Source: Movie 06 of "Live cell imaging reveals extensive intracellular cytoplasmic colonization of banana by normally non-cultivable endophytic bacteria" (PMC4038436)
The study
The authors use live imaging of fresh banana shoot sections, callus, cell suspensions and protoplasts, with and without stains, to ask what the very small particles seen inside banana cells are.

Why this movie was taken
Sectioning cuts cells open, so the authors turned to callus, whose loose cells can be viewed with the wall intact. Cells of cultivar Robusta were dispersed on a slide, rinsed repeatedly to remove any external bacteria and mounted in sterile water. Single bright-field view, ×100 objective (about ×1000). The caption mentions no stain; some callus samples in the study had dilute safranin (pink-red), so lack of stain is likely but not stated. There is no fluorescent marker; colours and bright or dark rims may be optical. The caption calls it an x–y–t scan (one plane over time), but focus differs between the first and last frames. The printed clock runs from 0 to 31 s. No scale bar.

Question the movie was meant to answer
What can be seen inside callus cells at high magnification, and does anything there move, where and how?

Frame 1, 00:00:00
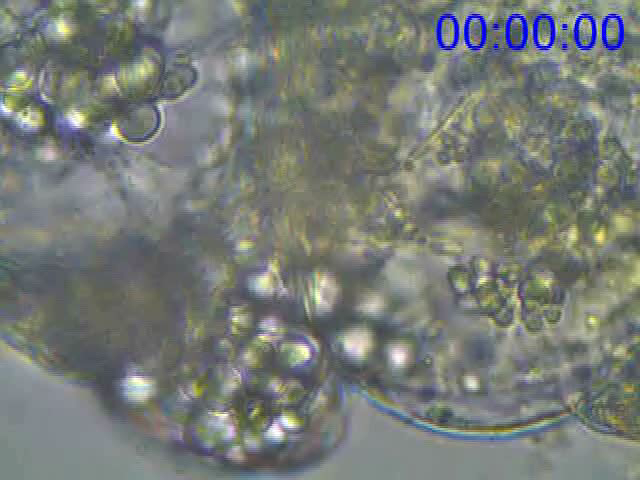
Banana callus is a mass of dedifferentiated, loosely joined cells. In such plant cells a wall held taut by turgor typically encloses a large vacuole, with the cytoplasm pressed into a thin layer and strands around it. Actin and myosin usually carry organelles along these strands, while small particles in watery spaces jitter by Brownian motion. The movie asks which small bodies lie within intact cells and whether they drift, stream, jitter or swim.

The cells at the clump's edge still bulge outward behind smooth, continuous walls, so they look unbroken, although shape alone cannot prove that they are alive. They hold clusters of rounded, highly refractile bodies, probably amyloplasts packed with starch, as is common in callus; lipid droplets are an alternative that an unstained view cannot exclude. In the close-up, the cell keeps such a cluster beside a clear, nearly empty region, probably vacuole, crossed by faint lines that could be cytoplasmic strands or walls at another depth. Much finer granules crowd the neighbouring cells; they could be mitochondria, small plastids, oil bodies or bacteria, and size and contrast cannot separate these. Cells overlap in depth, so some granules may lie above or below the cell they seem to occupy. One frame cannot show motion.

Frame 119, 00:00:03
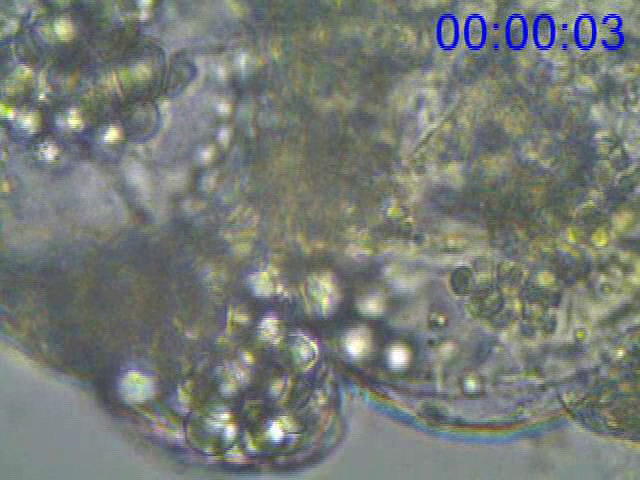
The callus cells hold their large refractile bodies in place over these three seconds, with no bulk streaming, but one small body already travels. A refractile body beside the grape-like cluster, roughly half as wide as the cluster's members, moves steadily away from it by nearly one member's width. The packed bodies in the bulging edge cell and the bright pair beside it stay put, so neither drift of the slide nor the focus shift explains this. A weak local flow or slow transport in thin cytoplasm could; the step is still too short to choose.

The focus shift changes the large bodies' rims and reveals a row of small round bodies along the margin of the cell with the clear interior, supporting the idea of a peripheral layer of cytoplasm around a vacuole. The large bodies are probably heavy amyloplasts held in such cytoplasm.

In the clear space on the cluster's other side, one tiny body stays almost in place while another shows up at slightly different spots, sometimes vanishing. This may be Brownian jitter, but different particles entering focus would look similar.

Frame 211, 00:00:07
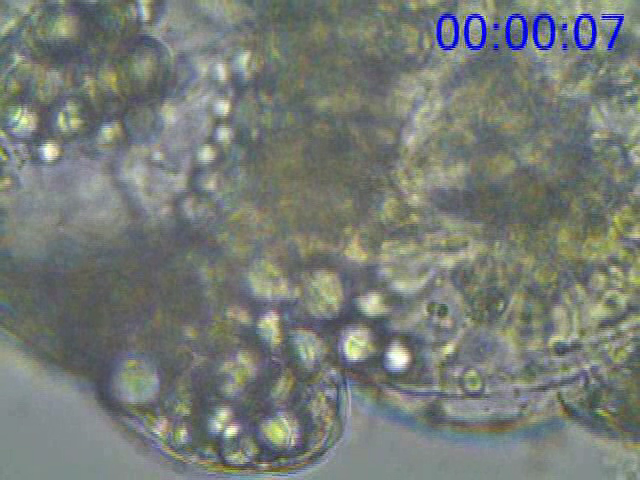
The callus cells still hold their large bodies in place, while several small ones travel slowly through the clear space of the cell with the grape-like cluster. The body that started beside the cluster darkens as focus passes through it and moves on by a little over one cluster member's width, coming to lie near an inner boundary line. A tiny ringed body farther along and a dark speck below the close pair shift the same general way, toward the packed edge cell, by about half to one such width. Shared direction with stationary neighbours suggests a weak local flow or slow transport in thin cytoplasm, more than independent jitter; these paths do not look like free swimming.

The close pair, now resolved beside the fading cluster, is not carried along and only turns slightly. It is probably attached or confined; division cannot be inferred.

The bulging edge cell's wall sharpens while its refractile bodies exchange bright rims for filled discs without changing neighbours. The grape-like cluster fades where it lies, so it has left the focal plane, not dispersed. The row of small bodies beside the other clear region stays put, as expected in peripheral cytoplasm.

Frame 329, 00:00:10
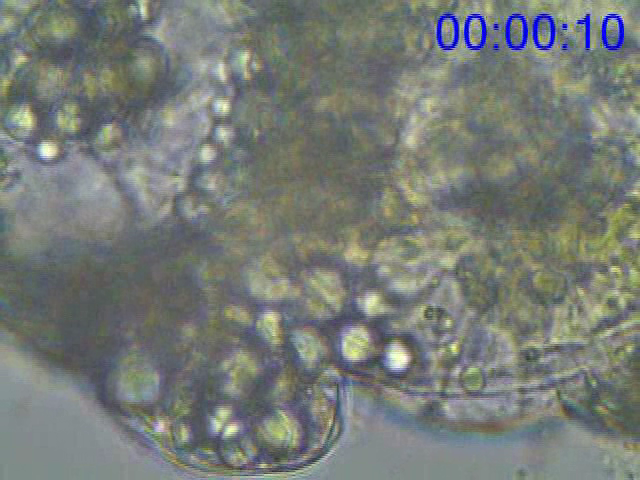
The callus cells show no bulk streaming, yet the small travelling body keeps going through the cell with the grape-like cluster. Followed through changes of focus, it moves about one and a half cluster-member widths in these four seconds, staying close to the inner boundary line and in much the same direction as before. Over ten seconds this path is too steady for confined Brownian jitter. Slow transport in a thin layer of cytoplasm, or a weak current beside it, fits better; its nature, organelle, droplet or bacterium, is not shown.

The close pair near the cluster stays together with only a slight shift while bright specks come and go just beneath it, so the pair is probably attached or confined and not in the same current.

The large bodies keep the same neighbours while focus moves away and partly returns. The rounded body beside the edge wall turns from bright-centred to a broader dark disc and back without leaving its place, so neither swelling nor a chemical change is needed; a plastid, starch grain or lipid droplet could behave this way. Tiny particles also appear in the water outside the wall, so not every fine body is necessarily inside a cell.

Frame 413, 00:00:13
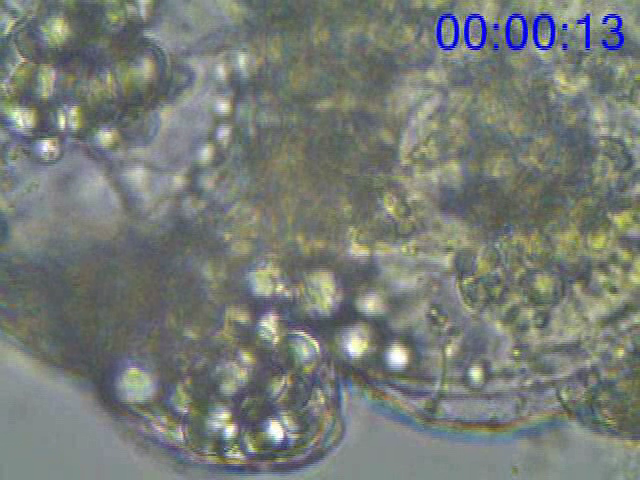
The small travelling body continues through the clear space but slows, moving less than one cluster-member width in about three seconds. It turns gradually from a dark ring to a bright point as focus passes through it, so it was neither lost nor replaced. The slowing would fit a weakening local current or looser transport in cytoplasm; focus alone would not carry a body past stationary neighbours.

The large bodies of the bulging edge cell keep their neighbours and regain bright, curved rims much as they had near 4 s, so focus is returning toward that depth and the arcs are optical, not swelling. The grape-like cluster begins to reappear as distinct round bodies.

A thin, curved thread sharpens gradually across the clear space, from just below the small pair to the outer wall, and then keeps its course. It could be a cytoplasmic strand crossing the vacuole, or a wall seen edge-on; its gradual appearance during refocusing does not show that it grew. If it is a strand, it may help hold the pair, which has only turned slightly in place. Another dark speck emerges close to the pair, but nothing is seen travelling along the thread.

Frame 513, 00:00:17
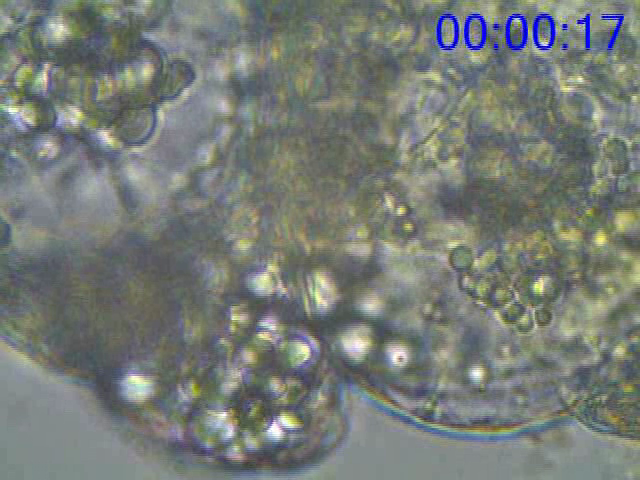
The grape-like cluster of plastid-like bodies comes back into focus rearranged. Focus has returned to nearly the depth of the first seconds, and the edge cell's bodies recover their early pattern almost exactly, but the cluster does not: a gap between its lowest bodies has closed, with shifts of up to about half a body's width. Its members keep their new order as they sharpen, so the change happened earlier, mostly while they were blurred. Slow rearrangement of the surrounding cytoplasm is likely; slight settling, or a local tilt exposing other members, is possible. The tight packing would suit amyloplasts gathered around a nucleus, though none can be identified.

The small travelling body goes only about half a body's width farther and pales.

The thread and the close pair fade together without being displaced, so they probably lie at similar depth, which is compatible with attachment but does not prove it. A third dark speck shifts about beside the pair. A dark point appears over one bright body near the edge wall. Over another farther along, a dark point slides from the centre past the rim, so that one is probably a separate small particle above or below it.

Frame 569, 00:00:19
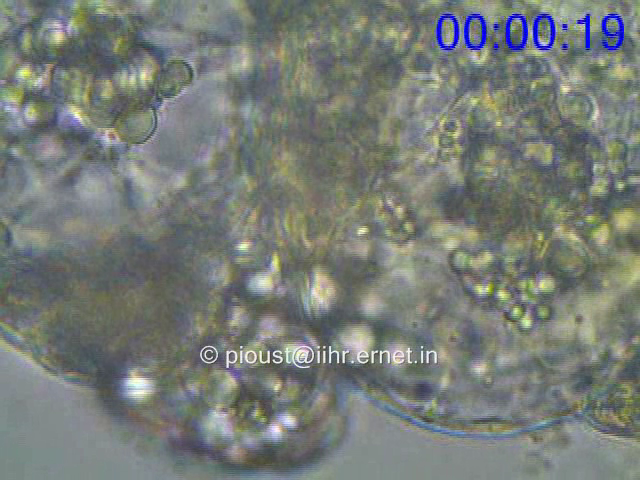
The callus cells keep their large, probably plastid-like bodies in place over these two seconds while focus moves on; nothing streams in bulk. Beside the clear space, the packed cluster turns from dark-rimmed discs to bright-centred ones with nearly the same arrangement, so the brightening is optical. A larger pale round outline emerges next to it; it could be a nucleus, a big plastid or a small vacuole, and its edge alone cannot decide. Farther up in the same region, a short row of small ringed bodies resolves, already in place.

The small travelling body takes one last short step in its old direction and fades into blur, so its later course is unknown.

The dark point over the bright body near the edge wall shifts slightly against that body before both are lost to defocus and the overlaid caption. This favours a separate particle above or below it over a focusing artefact. On the far side of the cluster a dark speck emerges and can be followed for about a second, moving less than its own width; Brownian jitter is enough to explain so short a step.

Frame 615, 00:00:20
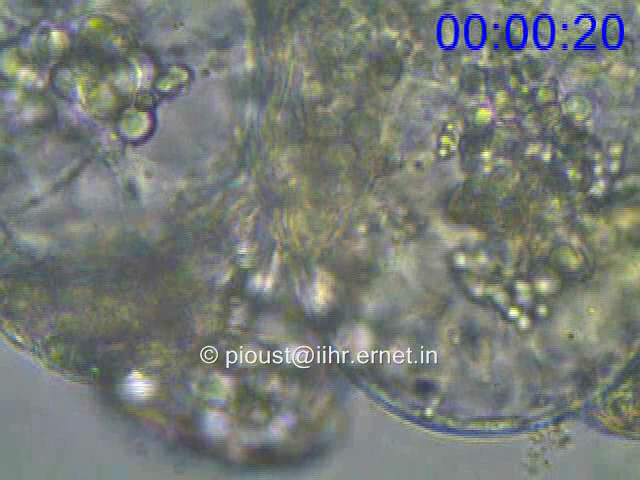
The callus cells keep their large bodies in place. As focus moves on, one cell with a large cluster reveals several thin processes fanning out from beneath it across a clear space. They sharpen over about a second along nearly fixed courses, so they were already there and did not grow. The layout fits transvacuolar cytoplasmic strands, which in other plant cells often radiate from cytoplasm around the nucleus and hold plastids near it. No nucleus is visible, however, and folds or walls at another depth remain possible. One strand looks knobbly, perhaps from small organelles in it, but nothing is seen travelling along it.

The rounded body at the cluster's edge gains a bright centre and dark rim in place, an optical change in a probable amyloplast. A dark speck emerges just beyond its neighbour, too late to follow. Beside the grape-like cluster, two specks can be followed as they change contrast with focus: one moves about its own width away from the cluster and the other rather less. Jitter or weak local flow could do this; a second is too short to tell. Fine particles outside the wall sharpen as a clump without dispersing, so they are probably stuck together or to the surface.

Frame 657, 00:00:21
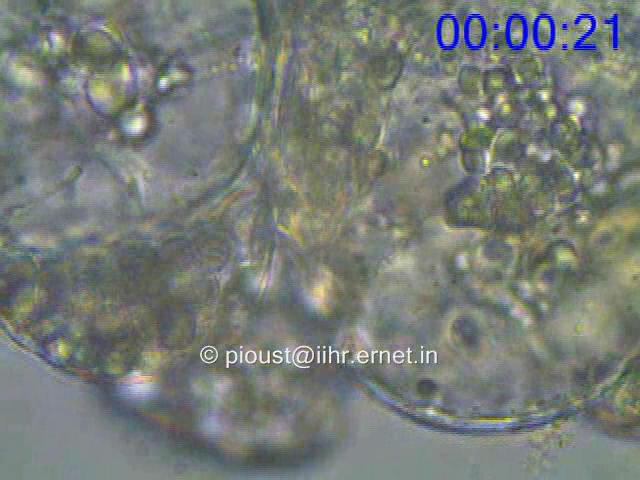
The callus cells still anchor their large bodies, and the most informative change is in one tiny particle. In the clear space beside the packed cluster, it turns from a dark spot to a bright point over about a second while shifting only slightly toward the cluster. Because it can be followed throughout, the reversal is best read as focus passing through one refractile particle. Brightness alone therefore cannot separate particle types here. Its small displacement fits confined Brownian jitter; a second dark speck nearby hardly moves, and neither swims.

The cluster itself resolves into tightly packed, partly flattened bodies that were already there, as expected of starch-filled amyloplasts pressed together. In the adjoining bulging cell, an oval body with a dark centre and pale rim sharpens in place; a small nucleus, plastid or vesicle are all possible.

The wall around the other cell's clear space becomes a smooth, continuous curve, supporting an intact boundary. Its fanning strands change from dark to pale where they lie, with nothing visibly carried along them.

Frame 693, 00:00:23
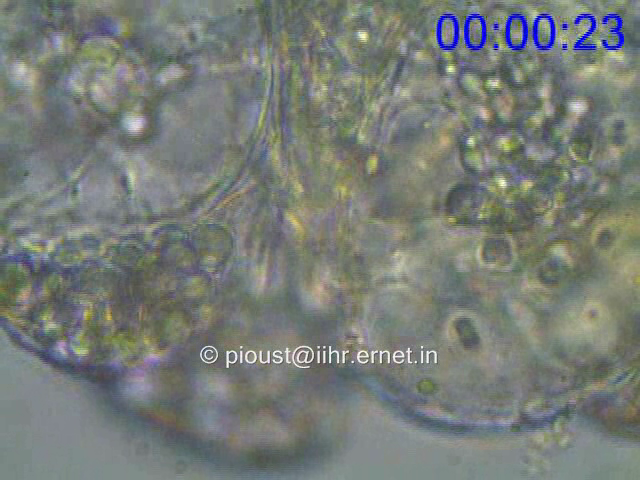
The callus cells keep their large bodies in place, and the densely filled edge cell beneath the strand-bearing cell now shows how its contents are arranged. What looked like granular cytoplasm resolves gradually into rounded bodies, with a row of larger ones along the inner boundary and others packed toward the outer wall. They sharpen where they lie, so they were not newly made or carried there. Amyloplasts filling most of the cytoplasm are likely, though small vacuoles or lipid bodies remain possible.

In the bulging cell, the oval body becomes a compact, slightly two-lobed dark body within a pale halo. Neighbouring bodies take on similar halos as focus shifts, so the halo is probably optical; this weakens my suggestion of a nucleus, and the lobes do not establish division. The round body near the wall also brightens in place.

The fanning strands keep their courses with no visible cargo. The tiny particle near the packed cluster fades almost where it lies, as a confined or attached particle would, and another dark particle resolves elsewhere in the bulging cell, too late to show a path.

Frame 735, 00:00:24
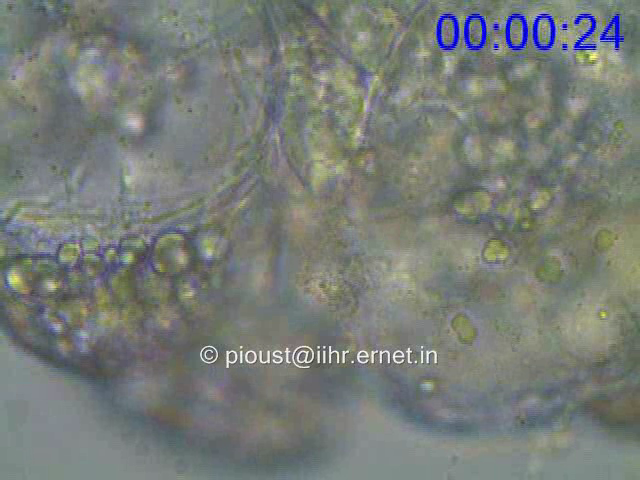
The callus cells keep their large bodies in place, and the densely filled edge cell now shows its storage-like contents most clearly. Along its inner boundary, the row resolves into smooth spheres of very different sizes, with small ones wedged between large ones. They gain bright centres and dark rims where they lie, so they are not swelling or fusing. Starch-filled amyloplasts remain likely, but such smooth roundness keeps lipid droplets a real alternative.

In the bulging cell, the two-lobed dark body becomes pale and filled with a thin outline, and its neighbours change likewise. Its dark core was therefore optical, but its waist persists, so the two lobes look real; it is probably a plastid-like body or two touching ones. A tiny particle nearby turns from dark to bright while shifting about its own width.

Many fine dark specks emerge over the strand-bearing cell and its neighbours. They may be organelles in cytoplasm near the cells' surface, or bacteria or debris on the outside; appearing with focus, they show no traceable swimming. A forked boundary also sharpens, probably where neighbouring walls meet.

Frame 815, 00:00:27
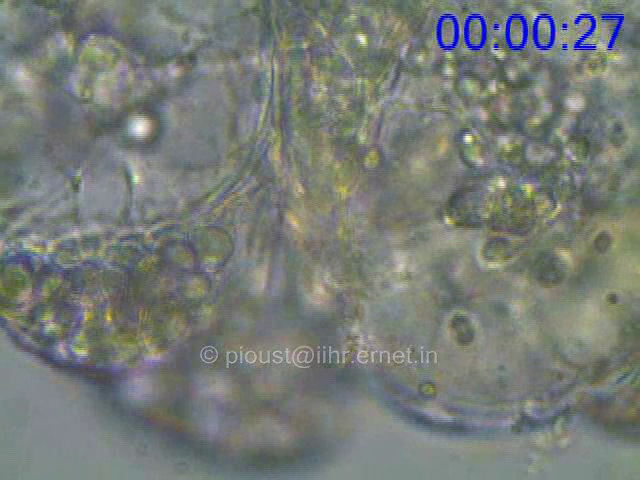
In the strand-bearing cell, the round plastid-like body at the cluster's edge begins to shift, by about a sixth of its width, while the spheres and walls of the densely filled cell beneath stay put. At matching focus the difference remains, so the cytoplasm holding it has probably moved slightly. The cell's two strands sharpen again and hold their thickenings, with no visible cargo.

Focus pauses near the cells' surface, then moves back inward. During the pause the fine specks over the strand-bearing cell can be followed for about a second; most shift by about their own width or less and two neighbours stay together, as expected of confined or attached particles. They fade as the strands sharpen, placing them nearer the surface, inside or outside the wall.

In the bulging cell, the oval body keeps its two lobes as it darkens and regains its halo, and a nearby round body looks three-lobed. Compound starch or touching plastids would fit; nothing shows division. A tiny particle there can be followed throughout as it turns from bright to dark, moving two to three of its own widths along a fairly steady course. So steady a path suggests weak flow or slow transport more than confined jitter.

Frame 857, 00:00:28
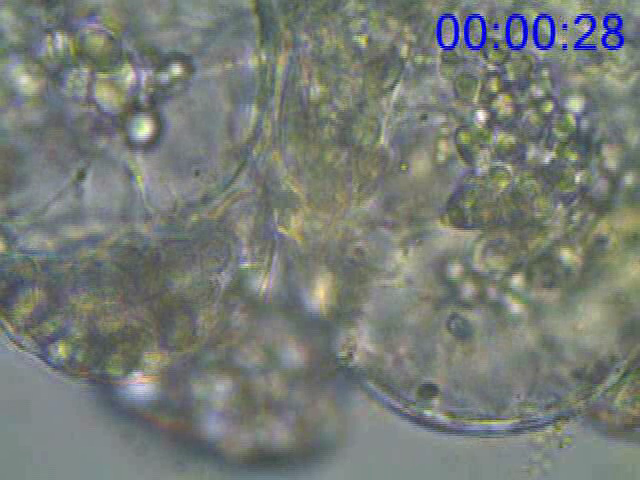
In the strand-bearing cell, the round body at the cluster's edge shifts a little farther, and the dark thickening on one strand moves the same way. The walls around them hardly move, so the cytoplasm that links cluster and strands is probably shifting or relaxing as a unit; for the thickening alone, a tilted strand seen through changing focus would look similar. Nothing is seen carried along a strand. Both strands thin out into finer processes that slant toward the cell's lower boundary while the plastid-like cluster above sharpens. Branching, and a depth close to that of the cluster, favour transvacuolar cytoplasm over walls or folds.

In the bulging cell, a group of small round bodies resolves gradually below the packed cluster, without any visible arrival from elsewhere. The oval body loses its dark core and halo, while the round body by the wall darkens, both in place.

Dark specks emerge in the clear spaces of both cells. One near the bulging cell's cluster can be followed briefly and barely moves, compatible with confined Brownian jitter; none swims or streams.

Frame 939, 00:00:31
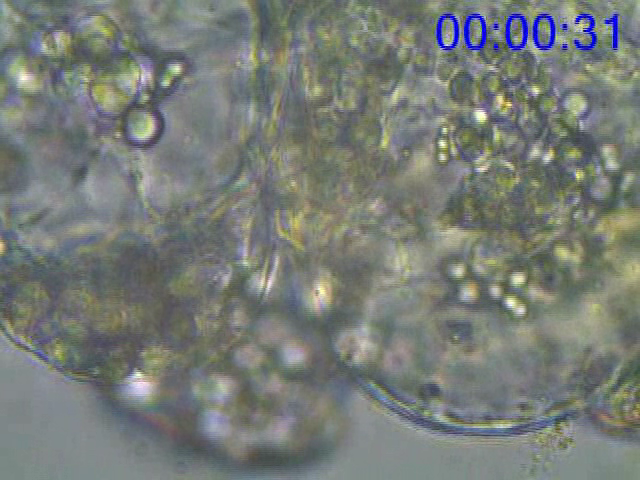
In the bulging cell, tiny particles move visibly while focus is nearly still. One bright particle over the oval body drifts first toward the grape-like cluster and then back across the oval toward the outer wall, about three of its own widths in all. The oval and its neighbours stay put, so this is probably a separate particle above or below it. Beside the packed cluster, another can be followed throughout and wanders about two of its own widths, changing direction. Such changing courses fit Brownian motion in a watery space; slow, irregular swimming is not excluded, but no fast or sustained run is seen.

Beside the packed cluster, a short chain of small bright bodies resolves from faint blurs within about a second, then holds its order and spacing. The bodies did not arrive or divide there; they are probably small plastids or oil droplets held in cytoplasm, though attached bacteria would look similar. The group below the cluster also sharpens in place into separate bright spheres.

In the strand-bearing cell, the edge body now stays where its earlier shift left it. One strand blurs while its neighbour keeps its course and thickenings, with no cargo visibly moving. These views cannot establish what the particles are, or whether the cells are alive.

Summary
Banana callus cells enclose plastid-like bodies and watery spaces behind continuous walls. Cytoplasm probably lines the walls and crosses the vacuoles as strands, holding most large bodies in place. At 0 s the cells show refractile clusters beside clear regions. From 0 to about 17 s one small refractile body travels from beside the grape-like cluster across the clear space, about five cluster-member widths in all, while its neighbours stay put. By 10 s refocusing reveals small bodies along another clear region's margin and a close, stationary pair. A thin thread sharpens near the pair at 13 s, then both fade by 17 s. Focus is then back near its first depth; the edge cell looks as before, but the grape-like cluster has rearranged slightly. Around 20 s fanning processes, probably transvacuolar strands, appear beneath another cluster. At 24 s a layer nearer the surface shows lobed bodies, fine specks and a cell densely filled with spheres. From 25 to 28 s, as focus returns inward, a round body at the strand-bearing cell's cluster shifts by about a fifth of its width. At 29–31 s tiny particles wander at nearly steady focus. Most brightness and rim changes are optical.

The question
The movie answers this partly. Apparently intact cells contain rounded bodies, probably amyloplasts or lipid droplets (0, 20 and 31 s), probable cytoplasmic strands (20–31 s) and much finer particles in the clear spaces. Most large bodies stay put; two clusters shift by half a body's width or less. Some small particles do move. One follows a slow, steady path for about 17 s, roughly a quarter of a cluster-member width per second, and another moves steadily for about 5 s (23–28 s). Others wander or jitter (19–21 and 28–31 s), compatible with Brownian motion. I saw no fast swimming and no bulk streaming. The steady paths fit weak local flow or slow transport in cytoplasm, but active movement is not excluded. Refocusing hides many paths, overlap in depth leaves it uncertain which specks are inside, and without a scale bar true speeds are unknown. In grape cell cultures, similar moving particles were read as intracellular bacteria after SYTO 9 staining and bacterial probe labelling (PMC7912260). Bright field alone cannot make that distinction here, nor prove viability.

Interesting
1. Neighbouring cells differ in contents: one is packed with spheres (24 s), another has wide clear space. This could reflect different storage or differentiation states. I am fairly sure of the contrast, less of its cause. Iodine, Nile red and a vacuole dye would identify the starch, lipid and vacuole.

2. One small body travels steadily (0–17 s), yet the probable strands carry no visible cargo (20–31 s) and the close pair near its path stays put. Local flow, slow actin-based transport or a motile bacterium could explain it. I am fairly sure of the movement, unsure of its cause. Fixed-focus time-lapse with a DNA dye, an actin inhibitor and a viability dye, with fixed cells as a control for passive motion, would test this.

3. Near the bulging cell's surface, several bodies are lobed (24–27 s). They could be compound starch grains, touching plastids or plastids paused in division. I am fairly sure of the lobes, but no division was seen. Iodine staining, a plastid-envelope or FtsZ marker, and hours of z-stacks would separate these.

